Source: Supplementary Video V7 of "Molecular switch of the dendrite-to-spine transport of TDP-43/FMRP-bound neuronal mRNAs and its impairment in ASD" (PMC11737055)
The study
The authors use cultured primary mouse hippocampal neurons to study how RNA-binding proteins and the mRNAs they carry move in dendrites and spines, and whether phosphorylation of the protein FMRP affects this.

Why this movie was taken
It appears to be one of a pair on neurons with or without CX-4945, an inhibitor of the kinase CK2, which phosphorylates FMRP. This one is probably the CX-4945-treated neuron, but the file does not say so. Red is transfected RFP-tagged TDP-43, an RNA-binding protein; white is endogenous Rac1 mRNA, detected with a Cy5 molecular beacon. White outlines mark the borders of the dendrite and its spines, drawn from a DIC image. The green line is probably the authors' track of one granule. Single panel, spinning-disc confocal. The printed clock runs from 0:00 to 2:56, probably minutes:seconds. Scale bar 3 µm.

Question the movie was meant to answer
How do granules containing TDP-43 and Rac1 mRNA behave over time in the dendrite and spines under this condition?

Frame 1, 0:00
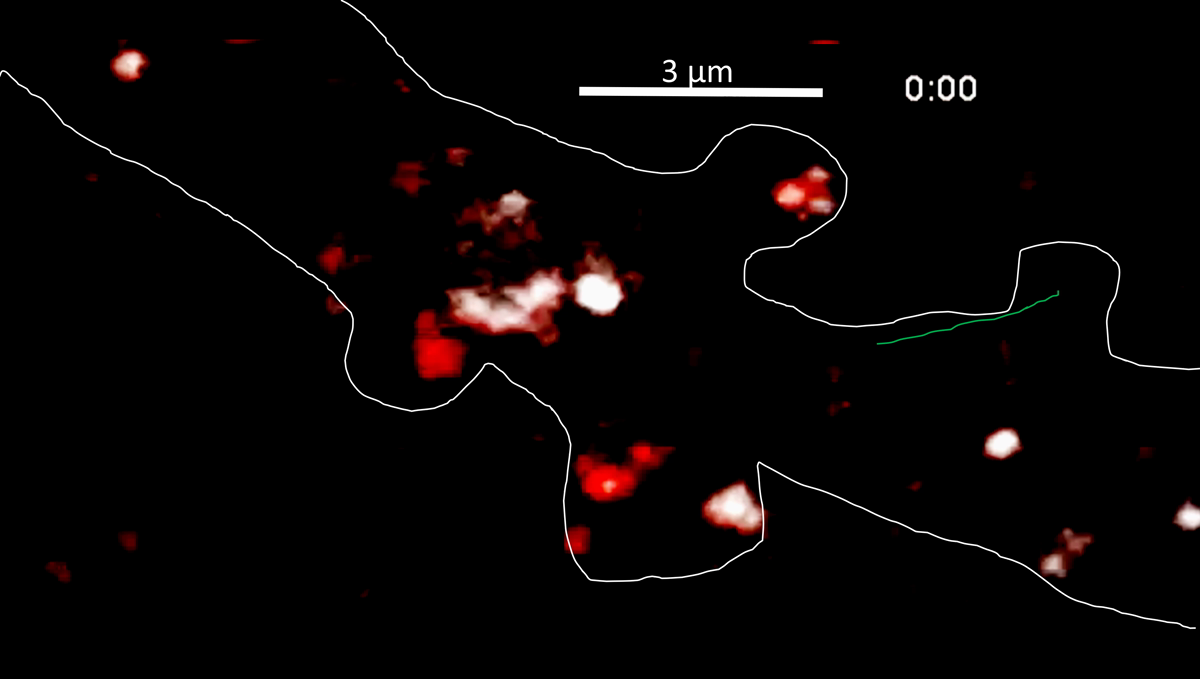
A hippocampal dendrite stores some of its mRNAs near synapses, packed with RNA-binding proteins into granules that are generally kept translationally quiet. Motors carry such granules along microtubules in the shaft; entry into a spine requires passage into an actin-rich compartment, although microtubules invade spines transiently. Rac1 mRNA is a telling cargo because Rac1 GTPase drives the actin remodelling that shapes spines. TDP-43 binds and represses this message in other work, together with FMRP, whose phosphorylation by CK2 is linked to repression. If CX-4945 is present here, the movie tests whether granules still move and reach spines when that phosphorylation is reduced.

At the start, Rac1 mRNA is concentrated with TDP-43 in an irregular cluster about 1.5 µm long in the shaft, probably several granules crowded together, while compact particles of roughly 0.5 µm sit apart along the dendrite. Composition varies: TDP-43 with little detectable Rac1 mRNA lies at one short protrusion, while neighbouring spines hold both mixed and TDP-43-rich granules. Those TDP-43-rich bodies may carry other transcripts or reflect excess transfected protein. The authors' track leads from shaft into a protrusion that holds no bright granule yet. Movement cannot be judged from one frame.

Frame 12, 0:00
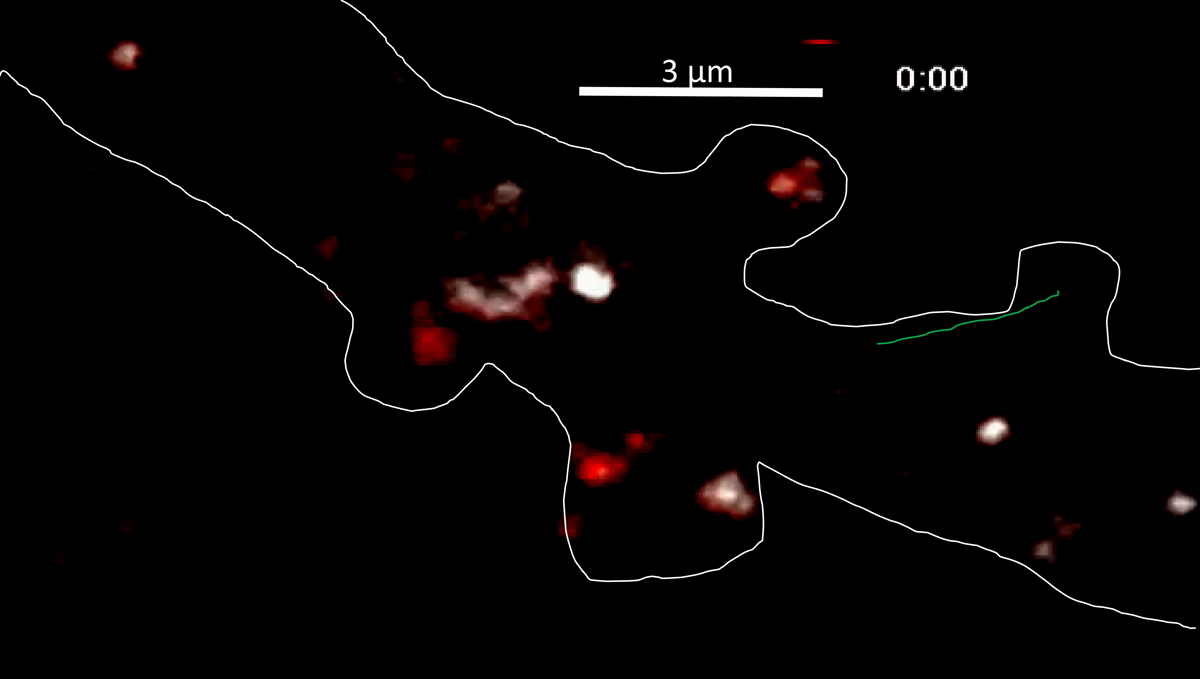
The granules have not measurably moved. All of them shift together by the same small amount, and the printed clock shifts with them and still reads 0:00, so this is a change in the display rather than transport. The overall dimming is not evidence of mRNA loss or granule disassembly either.

The dimmer display does separate signals that looked equally strong before. The compact granule beside the elongated shaft cluster stays brightest, so it probably holds the most Rac1 mRNA, whereas the cluster itself gives a weaker, uneven signal. That fits loosely packed neighbouring granules better than one dense body, although focus and beacon access also affect brightness. The mixed granule in the broad lower protrusion has a bright core and dimmer lobes, perhaps several particles held together. Its neighbour remains mainly TDP-43, so composition still differs within one protrusion. The tracked spine remains without a visible granule.

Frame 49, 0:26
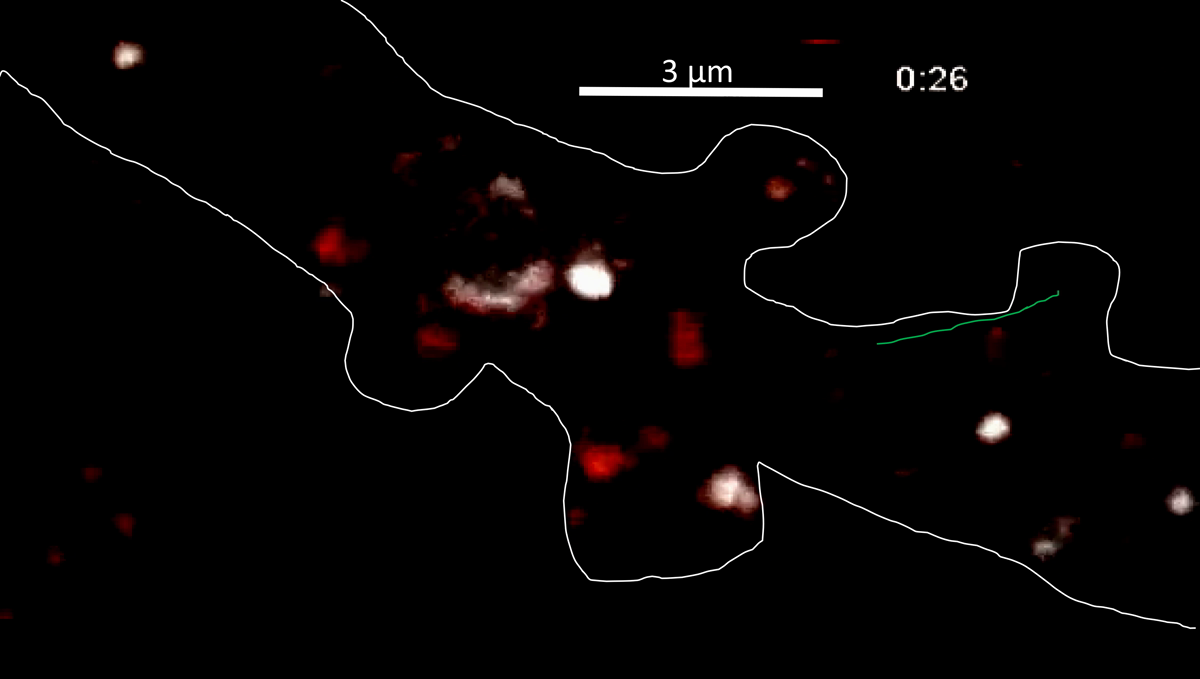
The Rac1 mRNA granules stay docked over these 26 s. The compact shaft granules, the elongated cluster and the mixed granule in the broad protrusion all hold their positions, although a motor-driven run in other neurons could cover several micrometres in this time. They are probably tethered to cytoskeleton or neighbouring structures. One interval cannot tie that to CK2 inhibition.

The TDP-43-rich bodies are more changeable. A patch with little Rac1 mRNA emerges in the shaft beyond the brightest granule from about 0:14 and strengthens in place, while another grows at the dendrite's edge. No particle is seen travelling to either site, so TDP-43 may be gathering locally, or a body may be rising into focus. Meanwhile the multilobed granule in the upper spine rearranges, then shrinks to a weak remnant without visibly crossing the neck; dispersal or loss of focus could explain that. Since patches brighten and fade simultaneously, uniform bleaching cannot explain both. A faint TDP-43 spot lies near the tracked spine's base, but entry is not visible.

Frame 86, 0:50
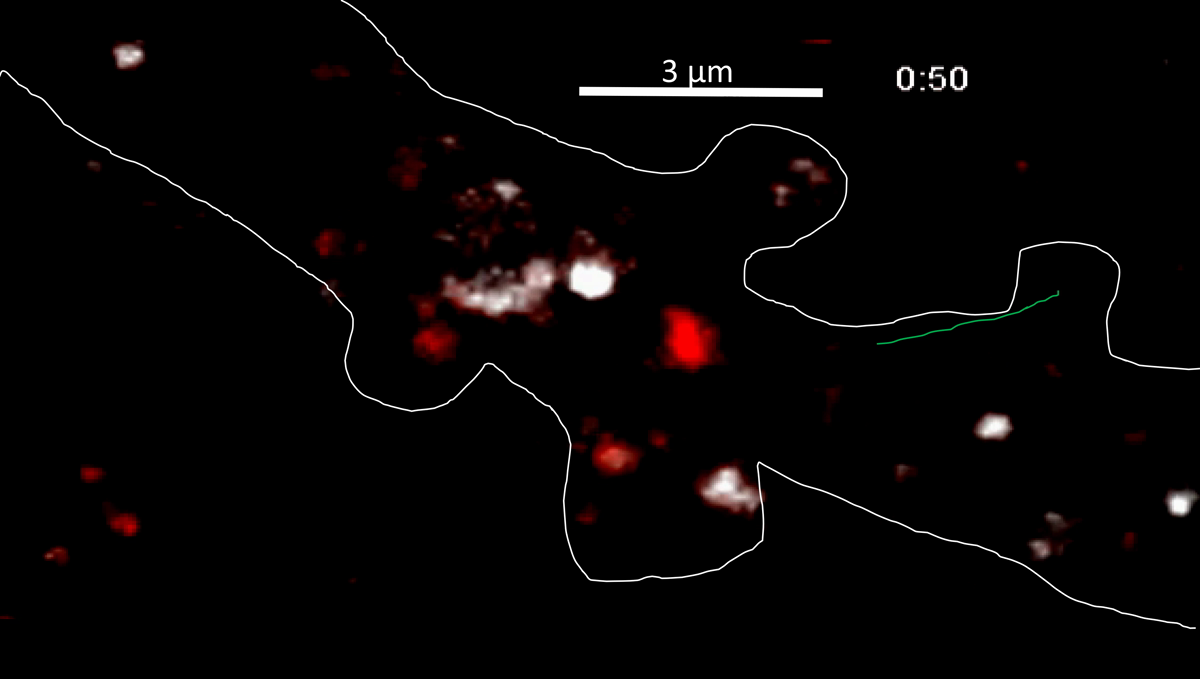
TDP-43 keeps accumulating, or coming into focus, at one fixed site in the shaft. The body beyond the brightest granule roughly triples in signal through the interval, with no Rac1 mRNA detectable and no particle seen joining it. Recruitment of TDP-43 from the soluble pool could do this without transport. Spots outside the outlined dendrite also brighten about threefold, so focal drift may contribute, but the TDP-43 body at the dendrite's edge fades from about 0:38, so the change is not uniform.

Rac1 mRNA granules in the shaft remain anchored for a second interval, which strengthens the case for tethering. Their beacon signal rises in every well-separated granule, by about 10–55%, including granules that do not move. A shared rise points to focus, beacon access or display rather than mRNA delivered to each one.

In the upper spine, the weak remnant regains Rac1 mRNA signal at 0:30, dims again, then shows several small lobes by 0:50. The material therefore probably stayed in the spine head, turning or shifting in depth. In the broad protrusion, the TDP-43-rich body shifts only about 0.2 µm, consistent with confined jostling. The faint spot by the tracked spine disappears without entering it.

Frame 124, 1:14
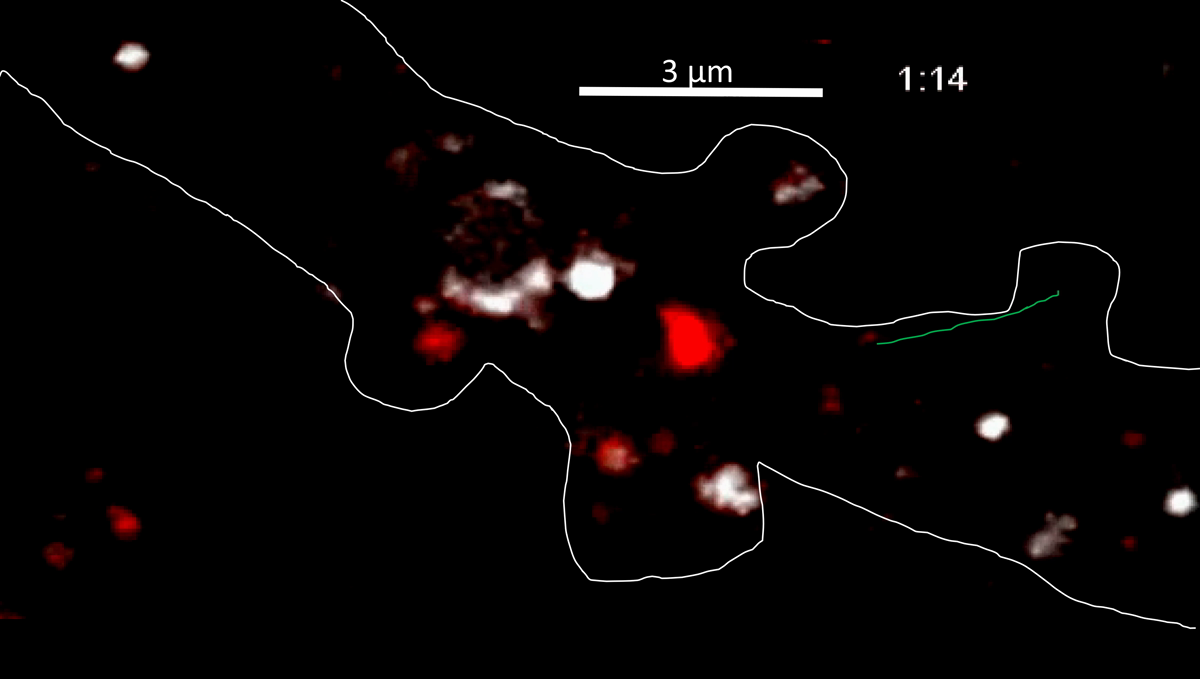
TDP-43 keeps building up in the Rac1-poor shaft body, which gains about half again in signal and broadens from roughly 0.7 to 0.85 µm. No particle visibly joins it. TDP-43 spots outside the outline brighten by a similar proportion, so a shift in focus could contribute to both; condensation from the soluble pool fits equally well, and saturation exaggerates the body's width. A second Rac1-poor TDP-43 body, at the short protrusion, also strengthens.

The elongated Rac1 mRNA cluster and the small cap of mRNA opposite it, both present since 0:00, now stand out more clearly as parts of an incomplete ring about 1.3 µm across with a dim centre. Granules may be lining a rounded organelle, perhaps a late endosome or lysosome, to which RNA granules attach in other neurons [PMC6890474]; nothing here labels one. The compact granules stay anchored, while the lobes in the upper spine separate and regroup without leaving the head.

A faint, intermittent TDP-43 spot appears at 0:59 about 0.4 µm before the start of the authors' track and drifts roughly 0.3 µm toward it by 1:14, mostly after 1:06. It is a candidate for the tracked granule, but has not entered the spine.

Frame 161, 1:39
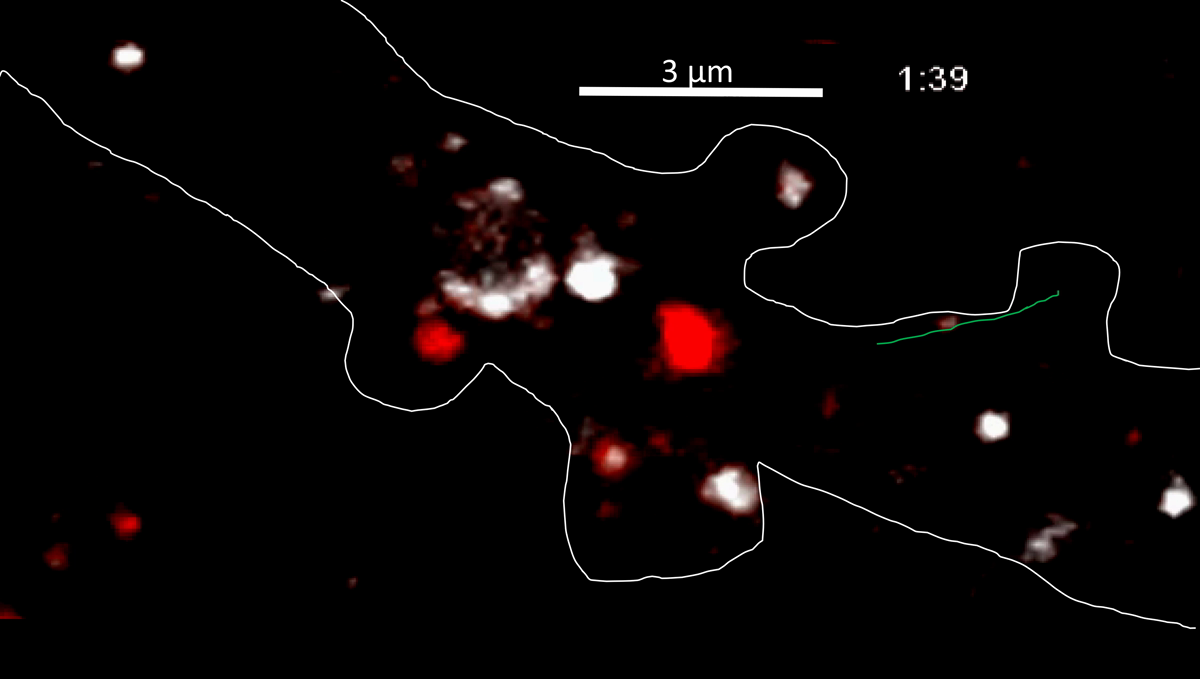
A small TDP-43 granule is probably advancing along the dendrite edge toward the tracked spine. The candidate at the start of the authors' track at 1:14 lies about 1 µm further along it by 1:39, still short of the spine. It is faint and intermittent, so its identity rests partly on the track, but most of the advance comes before about 1:27, at roughly 0.07 µm/s, with slower creep afterward. Even the faster phase is well below a sustained microtubule run, and fits brief motor steps with pauses, or actin-based movement. Its paler core at 1:39 is the first clear sign of Rac1 mRNA in it.

The larger shaft granules stay anchored, so mobility differs between particles. The Rac1-poor TDP-43 body gains roughly another quarter to a third in area and signal, and the second such body, at the short protrusion, gains about half, while TDP-43 spots outside the dendrite no longer brighten. Continued recruitment is therefore plausible, though a local change in depth could still contribute.

In the broad protrusion, the TDP-43-rich granule develops a clearer Rac1 mRNA core, gaining more beacon signal than the anchored granules do; mRNA recruitment or a turn into focus could explain this. Upper-spine lobes separate near 1:22, then come together by 1:31. Their Rac1 mRNA signal doubles between 1:22 and 1:27 and largely stays high, so material probably also moved into the focal plane.

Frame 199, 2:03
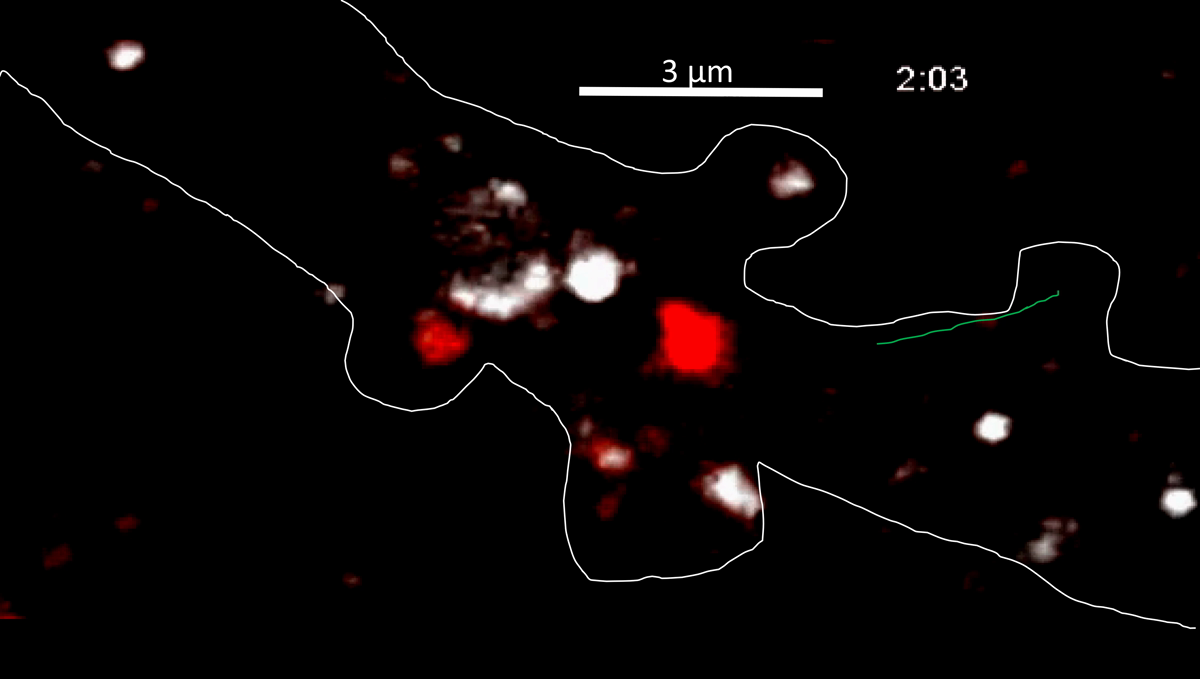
The small TDP-43 granule keeps creeping along the dendrite edge toward the tracked spine and reaches its base without entering. It covers roughly 0.5 µm in 24 s, about half the previous average speed, with small advances before 1:51 and between 1:55 and 1:59 and little progress in between. Such pauses fit brief motor engagement or movement through cortical actin better than a continuous microtubule run, although biased diffusion-like jostling cannot be excluded. Its Rac1 mRNA core is detectable at almost every time point up to 1:59 and moves with the TDP-43. Both signals drop together at 2:03, which fits one mixed granule slipping out of focus better than loss of its message.

In the broad protrusion, the Rac1 mRNA core strengthens further while TDP-43 extends to one side of it. This suggests a granule with unevenly distributed components, or two adjoining particles turning. The large Rac1-poor TDP-43 body grows until about 1:47 and then holds its size, while TDP-43 spots outside the dendrite lose more than half their signal. Their separate courses weaken a field-wide focal shift as the cause of the body's growth. The incomplete mRNA ring and compact shaft granules remain anchored. The upper-spine granule changes shape within its head, still confined there.

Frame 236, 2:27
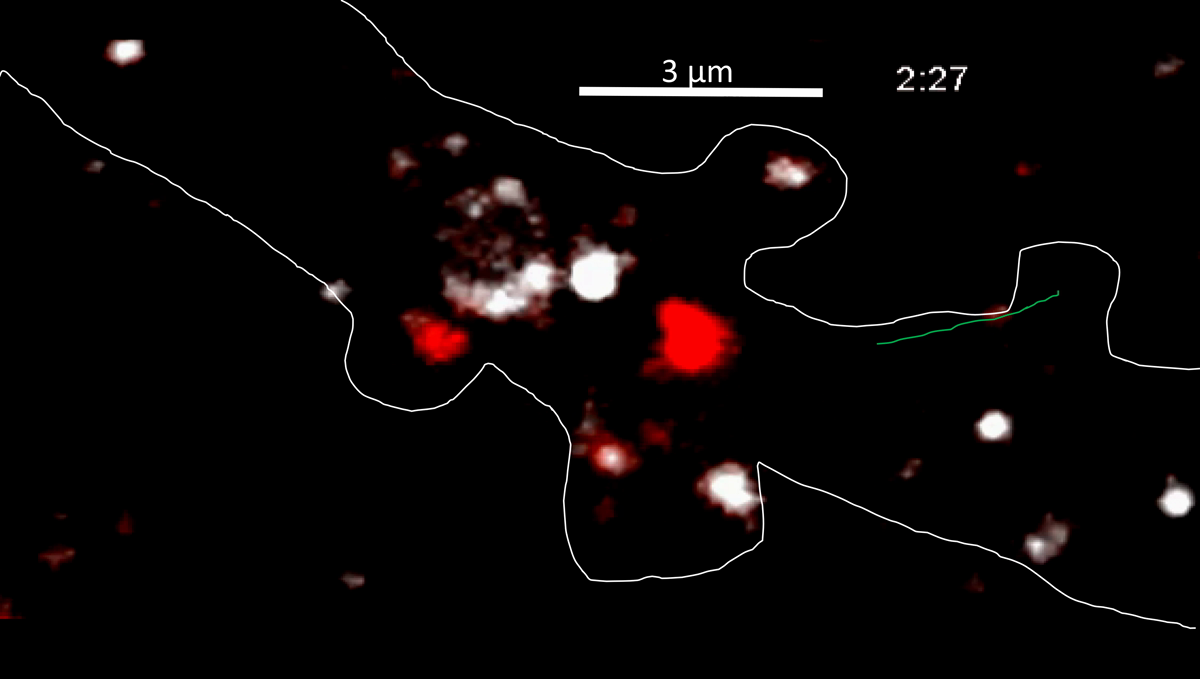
The small TDP-43 granule has stalled at the base of the tracked spine. After its slow approach along the dendrite edge, it drifts by less than 0.2 µm over the whole interval and remains roughly 0.8 µm short of where the authors' track ends inside the spine. It is visible again by 2:07 and its Rac1 mRNA core is clear at 2:16 and 2:20, so the brief fading was probably a shift in depth rather than loss of the granule. A pause here fits docking in the actin meshwork often found at spine bases, where lysosomes stall in other hippocampal neurons [PMC6669925]; no cytoskeleton is labelled here.

The resident granules mainly rearrange internally. In the upper spine, Rac1 mRNA compacts by 2:20, then loosens within the head. In the broad protrusion, the mRNA core alternates between off-centre and central within its TDP-43, as a turning granule would show. Its beacon signal now rises no faster than in other granules, although its steeper earlier rise leaves mRNA recruitment open. The shaft granules, the partial ring and the Rac1-poor TDP-43 body hold their positions and visible sizes.

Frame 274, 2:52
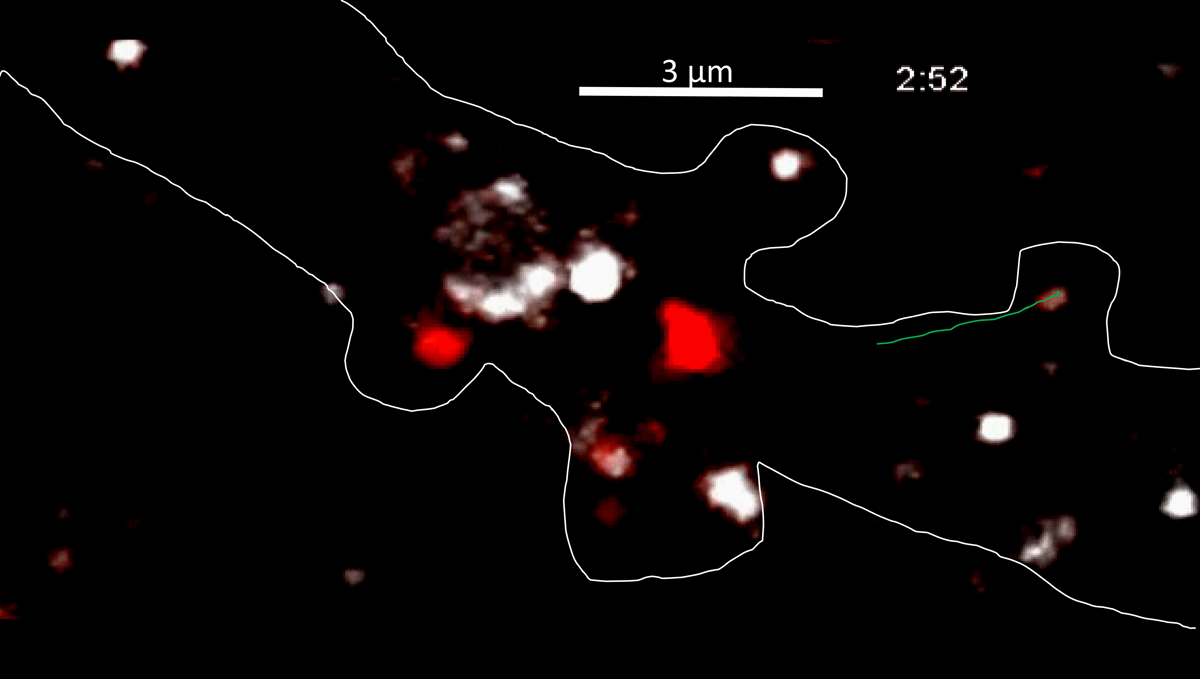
The small TDP-43 granule leaves its stall at the spine base and enters the tracked spine. It barely moves until about 2:39, then advances steadily by roughly 0.6 µm in 13 s, at about 0.05 µm/s, and reaches the end of the authors' track inside the outline by 2:52. The earlier pause was therefore transient docking rather than permanent capture. Slow, one-way entry fits a myosin working on spine actin or movement with the actin network; a brief microtubule-based step is also possible, since neither filament is labelled.

The granule brightens on entry in both signals, and its Rac1 mRNA core travels with the TDP-43, so it probably carries some Rac1 mRNA into the spine. Delivery would place the message near synaptic signals, but nothing here reports its translation.

The upper-spine granule loosens and then compacts into a bright, round particle within its head. The larger shaft granules and partial ring remain anchored, so mobility is still selective. The Rac1-poor TDP-43 body stays in place but loses roughly a seventh of its signal, so its growth has ended; dissolution, bleaching or a small change in depth could explain the loss.

